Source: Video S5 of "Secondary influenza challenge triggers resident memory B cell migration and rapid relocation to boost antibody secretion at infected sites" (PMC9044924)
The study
The authors infect reporter mice intranasally with influenza, wait weeks, infect them again, and use two-photon microscopy of lung tissue to study where memory B cells and antibody-secreting plasma cells (PCs) are and how they behave.

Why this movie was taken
It looks at PCs after a second infection. BAT mice (Blimp1-mVenus, AID-Cre, Rosa26-tdTomato) were infected, rechallenged 52 days later, and live lung explants were imaged 4 days after that. tdTomato permanently marks B cells that have switched on AID, and their descendants; mVenus reports Blimp1, marking PCs. Per the title card: red, tdTomato+ mVenus- cells (labelled BRM, resident memory B cells); yellow, tdTomato+ mVenus+ PCs (they can look green to yellow on screen); blue, collagen (second harmonic signal). The cyan signal is not explained. Single panel, Z depth 95 µm; the methods give one stack every 15-30 s for live imaging. Scale bar 50 µm; clock in minutes, 49 min in the last frame. The movie opens with a title card.

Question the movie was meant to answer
Do the plasma cells in this region of the lung move or stay in place during the recording, and how do they behave relative to the surrounding tdTomato+ cells?

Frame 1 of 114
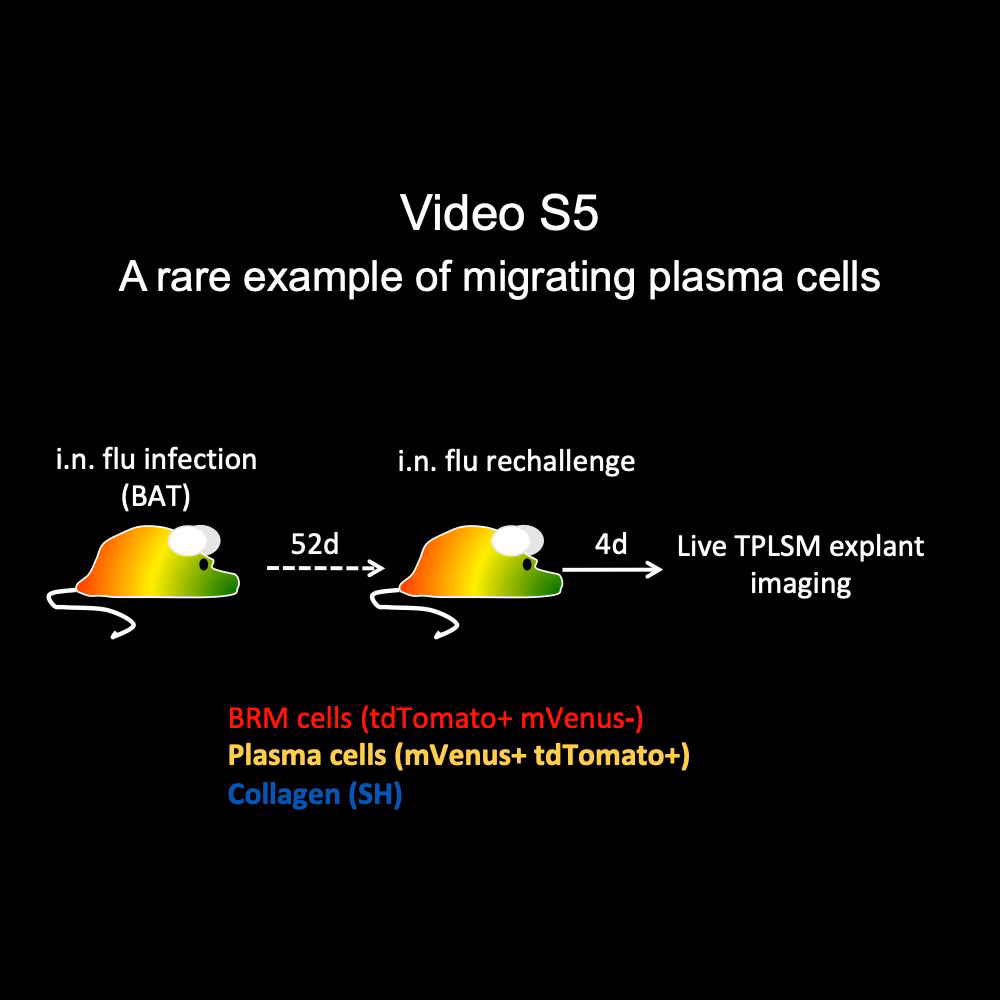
The system is the lung's local B cell memory, caught early in a recall response. Influenza infection drives B cells to switch on AID, the enzyme behind class switching and antibody mutation, and here that event marks them and their descendants permanently with tdTomato. Some of these cells stay in the lung as resident memory cells. When antigen returns, memory B cells can turn on Blimp1, which shuts down much of the B cell programme and builds the secretory machinery; mVenus reports that step. Four days after rechallenge is early for newly primed naive cells, so double-positive plasma cells probably come from reactivated memory, although survivors of the first infection could contribute.

In other tissues, newly formed plasmablasts can migrate, whereas mature plasma cells often settle in supportive stromal niches, while memory B cells tend to be motile. The movie tests whether plasma cells here crawl or stay put among their tdTomato+ mVenus- relatives, with collagen as the tissue landmark. An explant lacks blood flow, so movement should reflect crawling within tissue.

No tissue is visible yet: this frame only sets out the 52-day and 4-day schedule. Its title calls the plasma cell migration "rare", so the region was chosen as an exception, and the cells themselves must still show it.

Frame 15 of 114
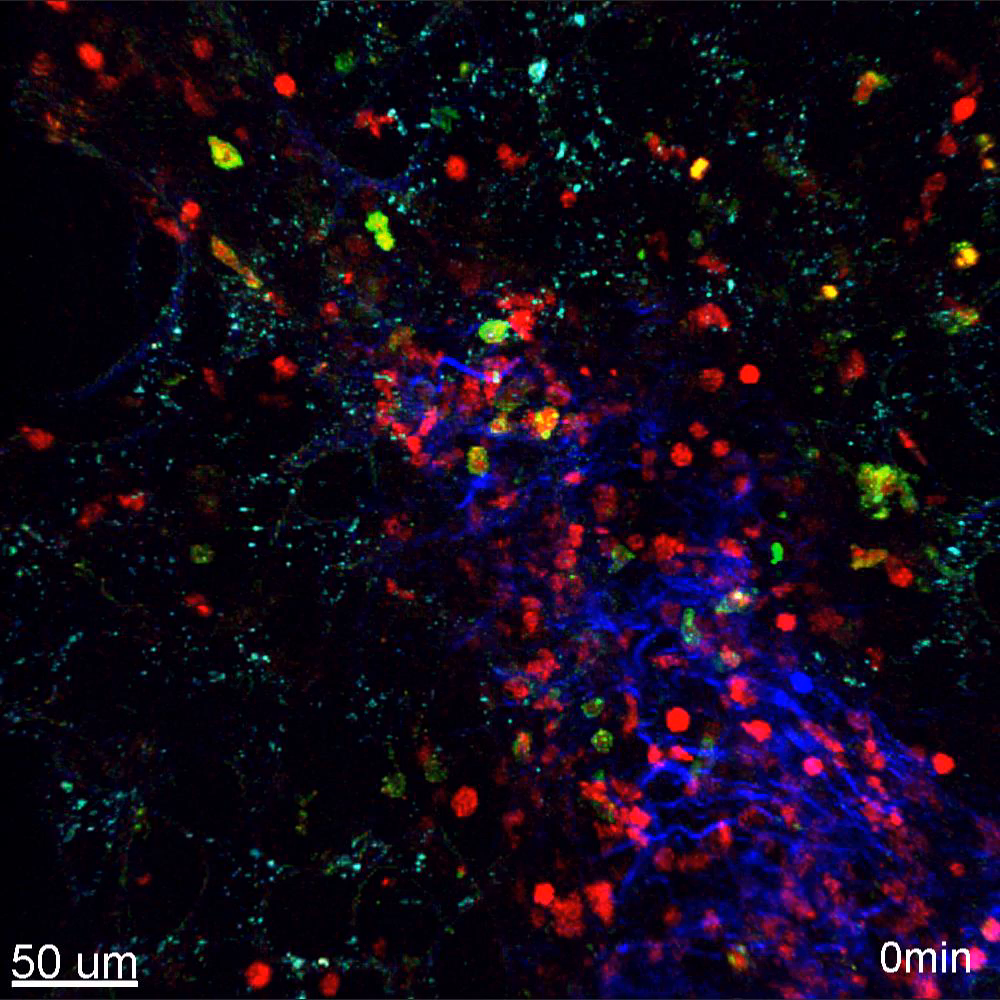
The recalled lung holds memory-lineage B cells and plasma cells side by side, but in different proportions by location. The tdTomato+ mVenus- cells crowd along a thick collagen tract, probably the connective tissue around an airway or large vessel, where fibroblasts and immune cells commonly form survival niches. The double-positive plasma cells are fewer: some sit within or beside this crowd, while many lie out in the sparser tissue, around dark spaces that are probably alveoli or other air spaces. Antibody made there would be released close to the infected epithelium.

The mVenus-to-tdTomato balance varies between plasma cells, perhaps because they express different levels of Blimp1, although depth also affects brightness. Most are compact, but one beside a thin, collagen-lined space is drawn out into a spindle, a shape that fits crawling or squeezing through a narrow gap. Another is pinched into two lobes; together they cover about the area of one neighbouring plasma cell, so this is probably a single constricted cell rather than a pair. Elsewhere a plasma cell lies against a tdTomato+ mVenus- cell. This is 0 min, so shape only hints at movement.

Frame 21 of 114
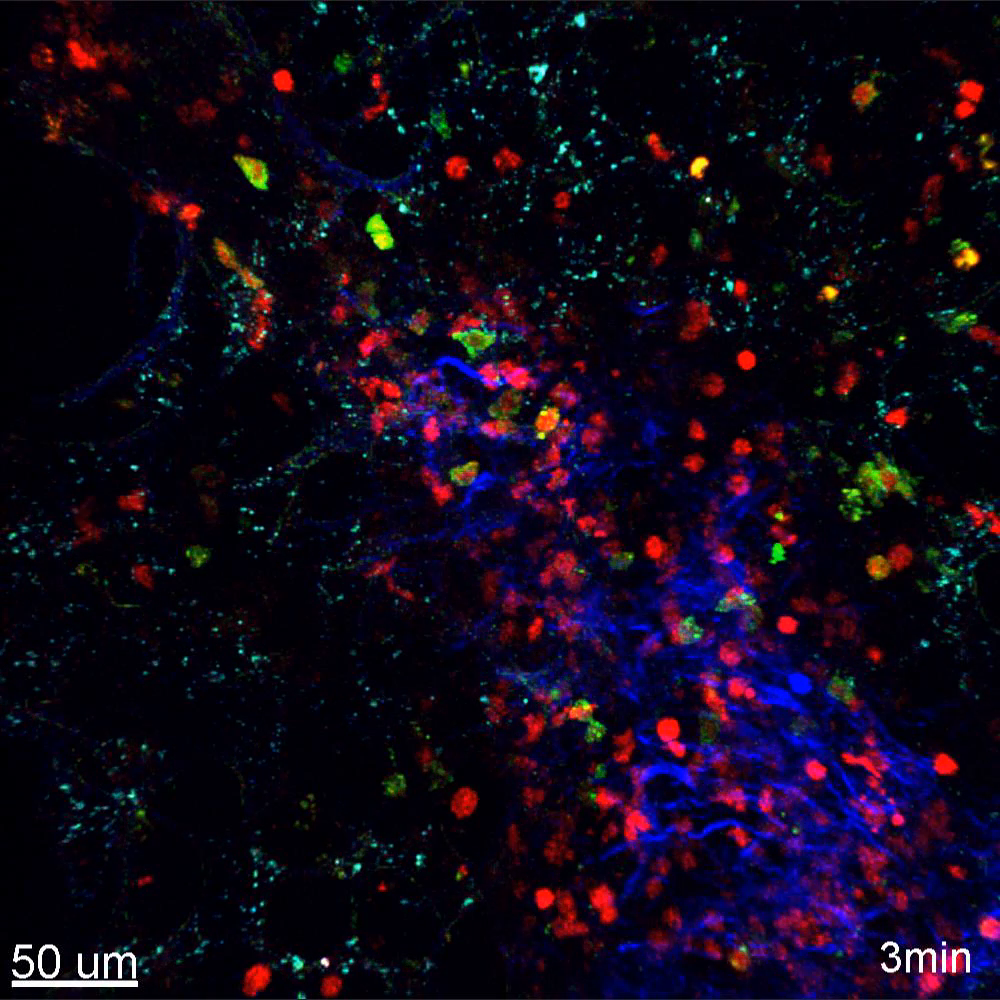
Some plasma cells are crawling, so Blimp1 expression has not immobilised all of them. One in the sparse tissue, above the spindle-shaped cell, advances steadily by about 13 µm in 3 min, roughly 4 µm/min, tapering as it goes. Two others at the edge of the memory-cell crowd shift about 7-8 µm while changing shape. The collagen stays in register, so this is cell movement rather than tissue drift, probably amoeboid crawling driven by actomyosin and perhaps guided by chemokines.

Other plasma cells stay put, including the two-lobed one and several compact, bright double-positive cells. They could be adhering to a niche or pausing. The spindle-shaped cell also holds its place, so its shape alone did not predict crawling; it may be confined or anchored.

The tdTomato+ mVenus- cells are mixed too: many in the crowd rearrange and change shape, while several round ones barely move. Both populations therefore include mobile and stationary cells, but 3 min is too short to tell arrest from a pause.

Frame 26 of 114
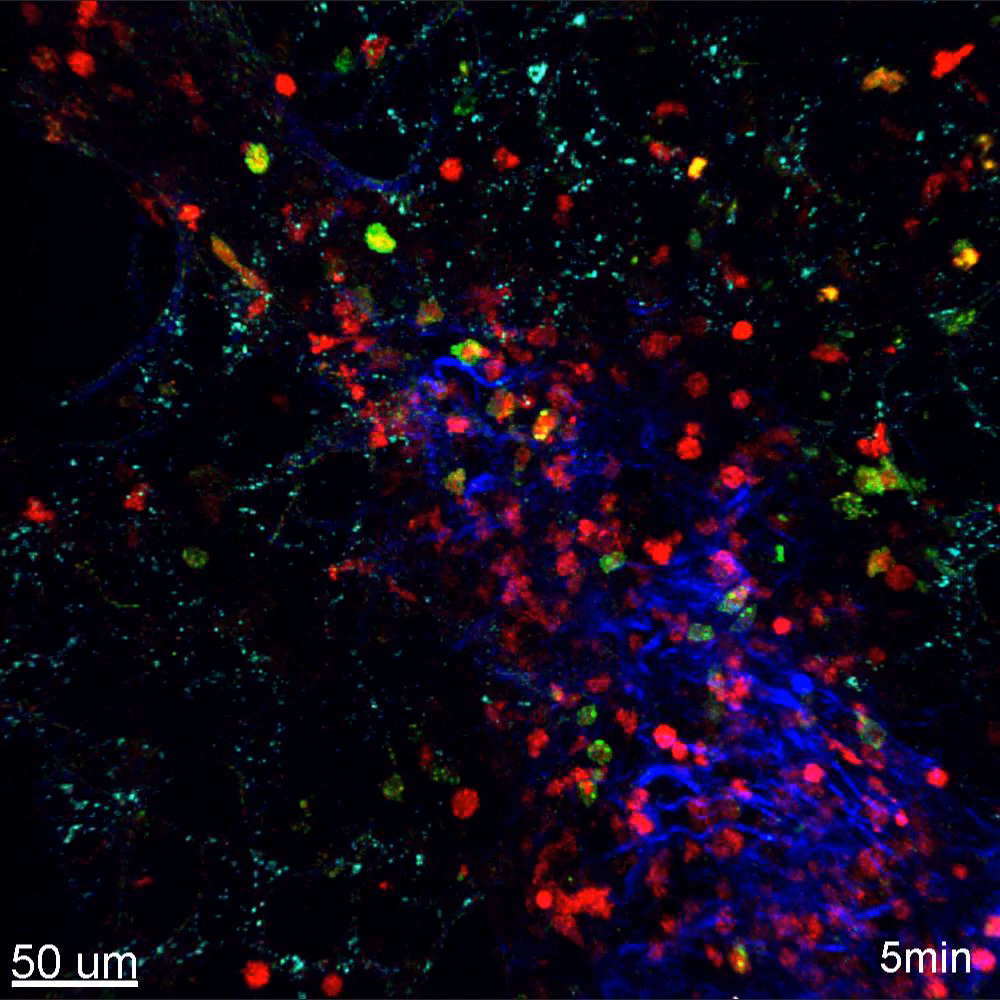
Crawling plasma cells here alternate between runs and pauses, so their motility is intermittent. The cell followed earlier turns sharply, moves another 5 µm or so, then rounds up and stops for about the last minute, probably as its leading edge collapses and its cortex contracts evenly. Another, in the sparse tissue far from the crowd, starts compact, travels about 9 µm in 2 min and lengthens as it turns, a polarised crawl of about 4 µm/min. Within the crowd, several plasma cells change shape but shift only 4-5 µm, perhaps probing or hemmed in by neighbours. The two-lobed plasma cell draws together into one compact body, as expected of a single constricted cell.

The spindle-shaped cell and several small, bright double-positive cells still hold their places, which strengthens the case for anchoring without proving it.

Some tdTomato+ mVenus- cells keep pace with or outrun the fastest plasma cells. One stretches and moves about 11 µm toward a large, irregular mVenus+ cluster. Its branched, granular outline leaves its identity uncertain, because some myeloid cells also express Blimp1 (PMC8829541). Proximity there does not establish signalling.

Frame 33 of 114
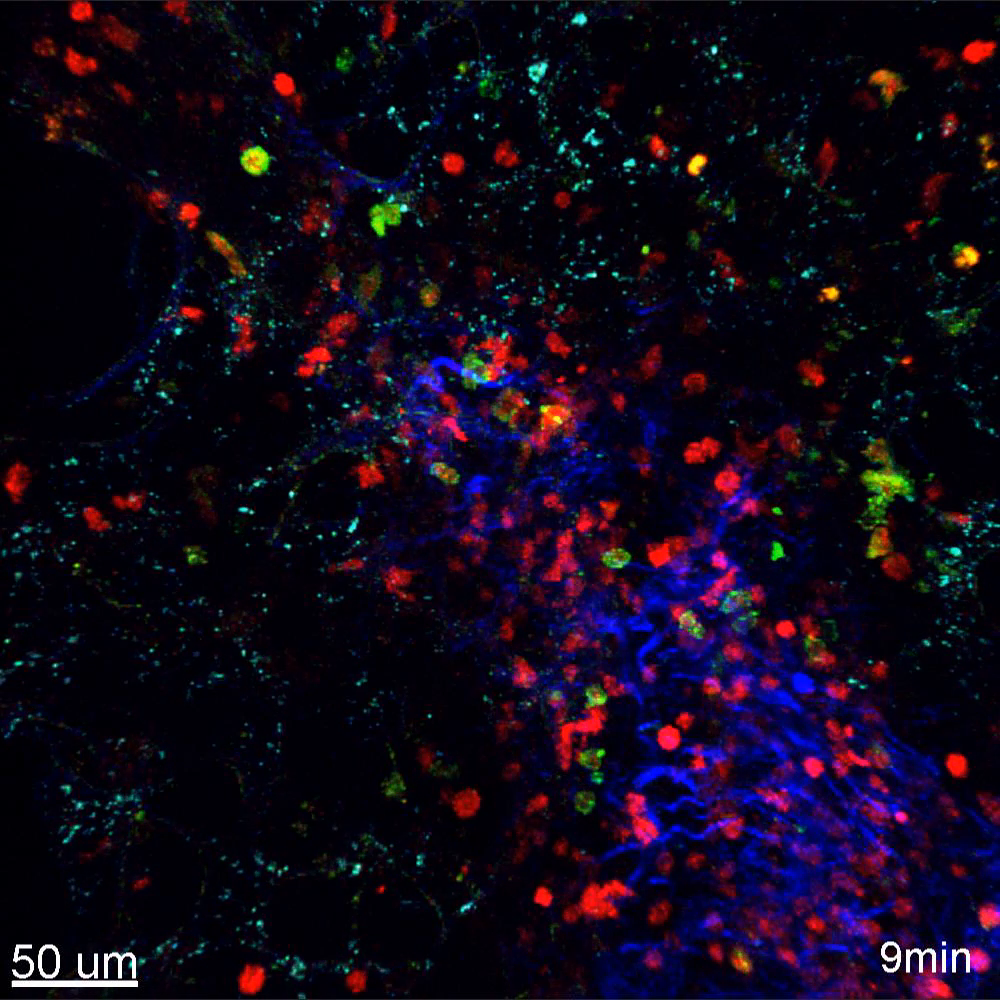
Pauses and runs now differ from cell to cell, which supports intermittent plasma-cell crawling. The plasma cell that had rounded up above the spindle stays stopped for these 4 min. A neighbour in the sparse tissue sits almost still until about 7 min, then becomes lobed and moves roughly 8-9 µm. It has probably re-established a protruding front, so a short stop need not mean permanent settlement.

In the crowd, several plasma cells shift about 5-8 µm, while others within the collagen tract mostly deform in place. The small, bright double-positive cells in the sparse tissue remain fixed, and the spindle shortens without travelling.

The tdTomato+ mVenus- population is also mixed: some cells cover 12-14 µm, but several round ones barely move. The one that approached the mVenus+ cluster appears to move away again, favouring a passing encounter over stable contact, although it may also have changed depth.

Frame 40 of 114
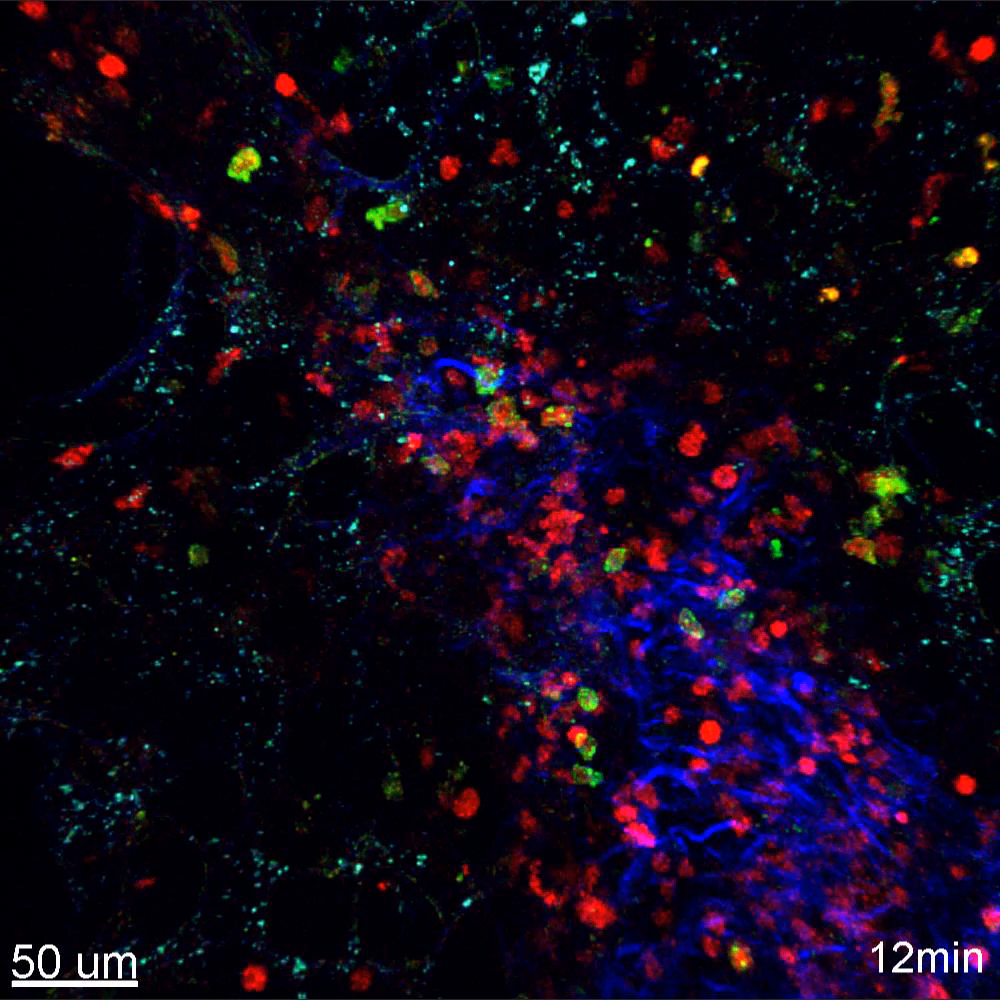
The plasma cell above the spindle breaks its long pause, showing that several minutes of stillness need not mean settlement. It stays round until about 11 min, then becomes lobed and shifts about 5 µm, probably because a new protruding front has formed. Its lobed neighbour now stretches without travelling far, while a plasma cell in the far sparse tissue draws out to roughly 20-25 µm.

At the edge of the crowd, the lowest of three plasma cells closes by about 11 µm on the others. Those within the collagen tract mostly reshape in place, and the small, bright double-positive cells remain fixed.

The large mVenus+ cluster now looks more like several cells. The double-positive cell beside it reshapes with little net travel and is still against the tdTomato+ mVenus- cell it has lain beside since the start. Twelve minutes is longer than a passing bump, so the two may adhere or share a spot, though nothing here reports signalling. Elsewhere, one tdTomato+ mVenus- cell probably covers about 25 µm, outpacing the plasma cells. Extra tdTomato+ cells in the crowd could reflect a slight focus change rather than recruitment.

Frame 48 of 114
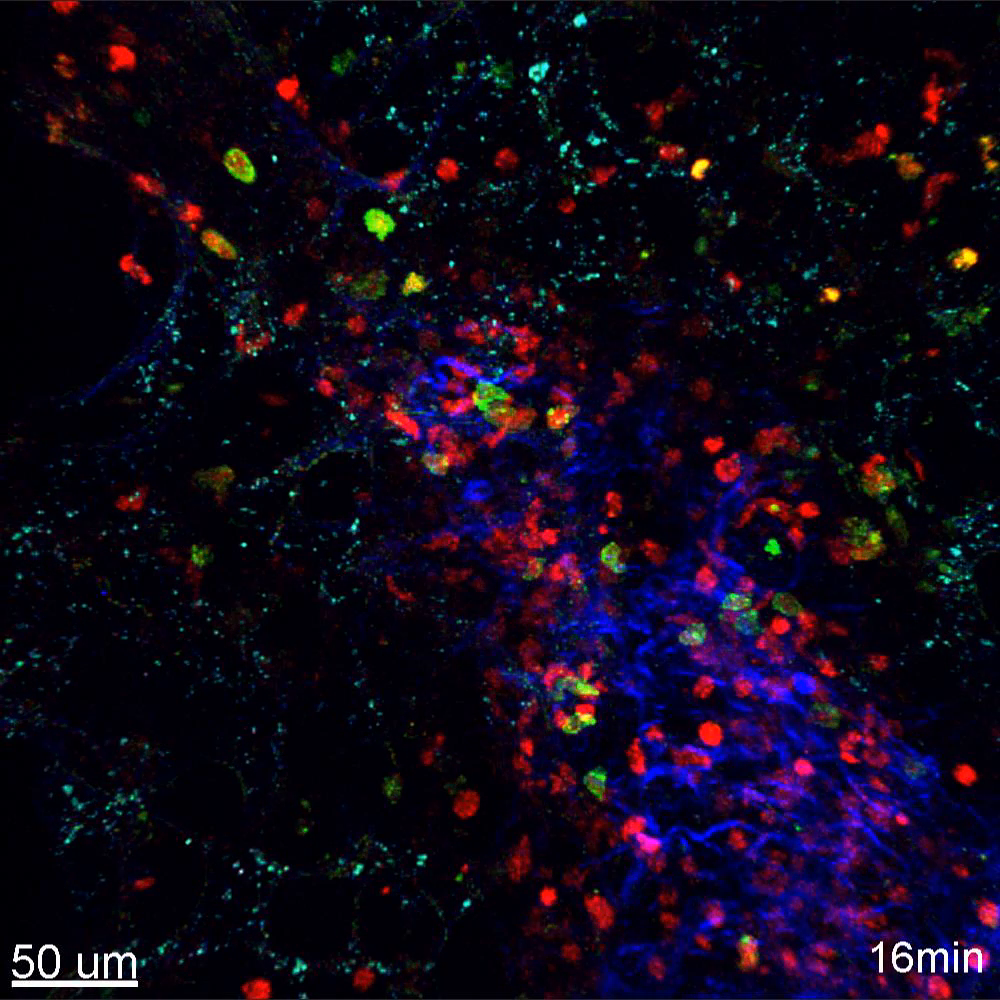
Plasma-cell encounters at the edge of the crowd prove short-lived. The three cells that had drawn together separate after about 15 min: the upper two move roughly 7-10 µm, most of it within about a minute, and end up packed among several tdTomato+ mVenus- cells, while the lowest stays behind. This fits independent crawling better than a stable cluster, and contact alone does not show signalling.

In the far sparse tissue, the long plasma cell probably travels 25 µm or more and ends compact, as if its rear caught up with its front. Above the spindle, the restarted cell smooths into an oval and almost stops again; its neighbour retracts its lobes and shifts only about 5 µm. The small, bright double-positive cells still do not move.

Extra mVenus+ cells appear in the collagen tract, probably by entering the imaged depth, since making a visible amount of new reporter usually takes hours.

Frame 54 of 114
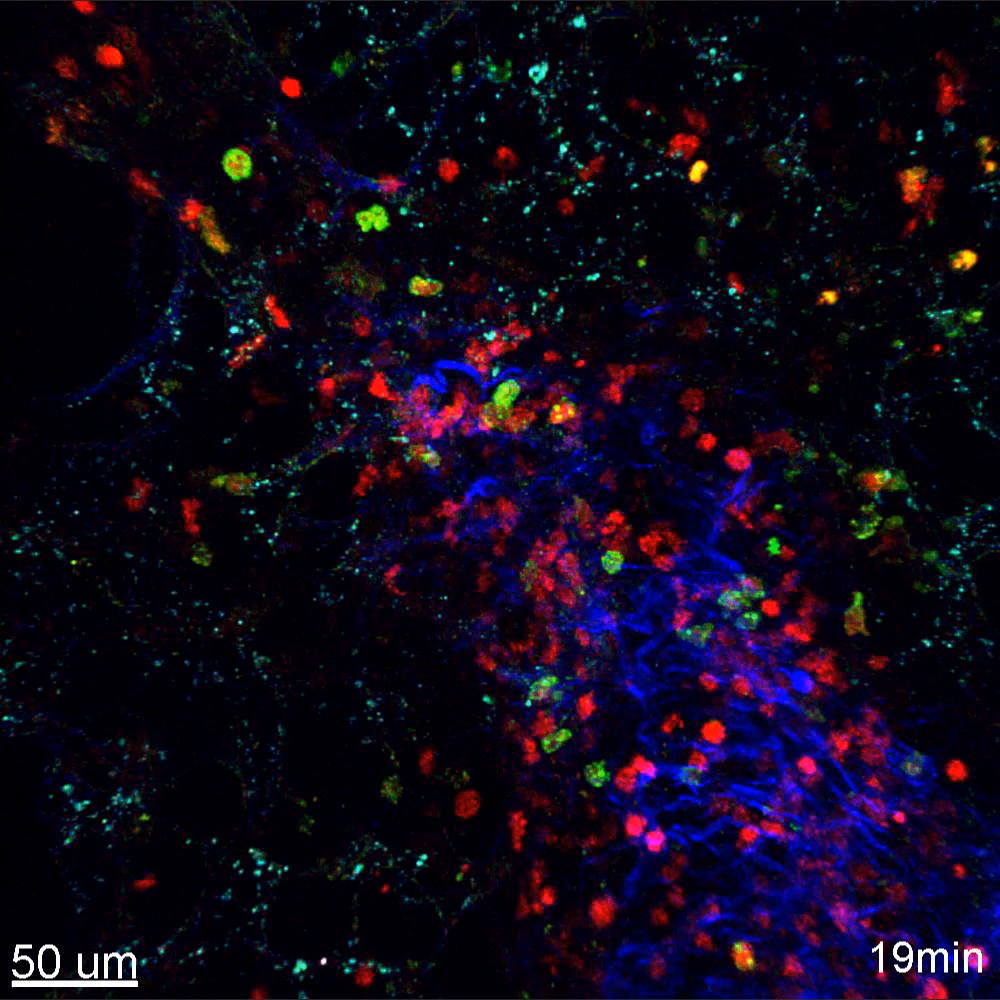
Plasma cells that had been packed together among tdTomato+ mVenus- cells now part, which supports the view that they crawl independently. The upper pair separates from roughly 12 to 21 µm: one shifts about 13 µm sideways, toward the sparser tissue, while the other partly retraces its path and rounds off. Being surrounded by memory-lineage cells therefore does not hold them in place.

Beside the large mVenus+ cluster, the double-positive cell that had kept a tdTomato+ mVenus- cell at its side for about 17 min elongates and departs. It ends about 26 µm away and tapers, so even this long contact was not permanent arrest. About 18 µm of that falls between two frames half a minute apart, faster than any other plasma-cell step so far, so a second cell entering the imaged depth remains possible.

The far sparse cell lengthens again and moves about 8 µm. Above the spindle, the oval cell rounds up and its neighbour becomes deeply lobed, but neither travels far: cortical activity need not produce net migration. The small, bright double-positive cells remain fixed, as do several round tdTomato+ mVenus- cells.

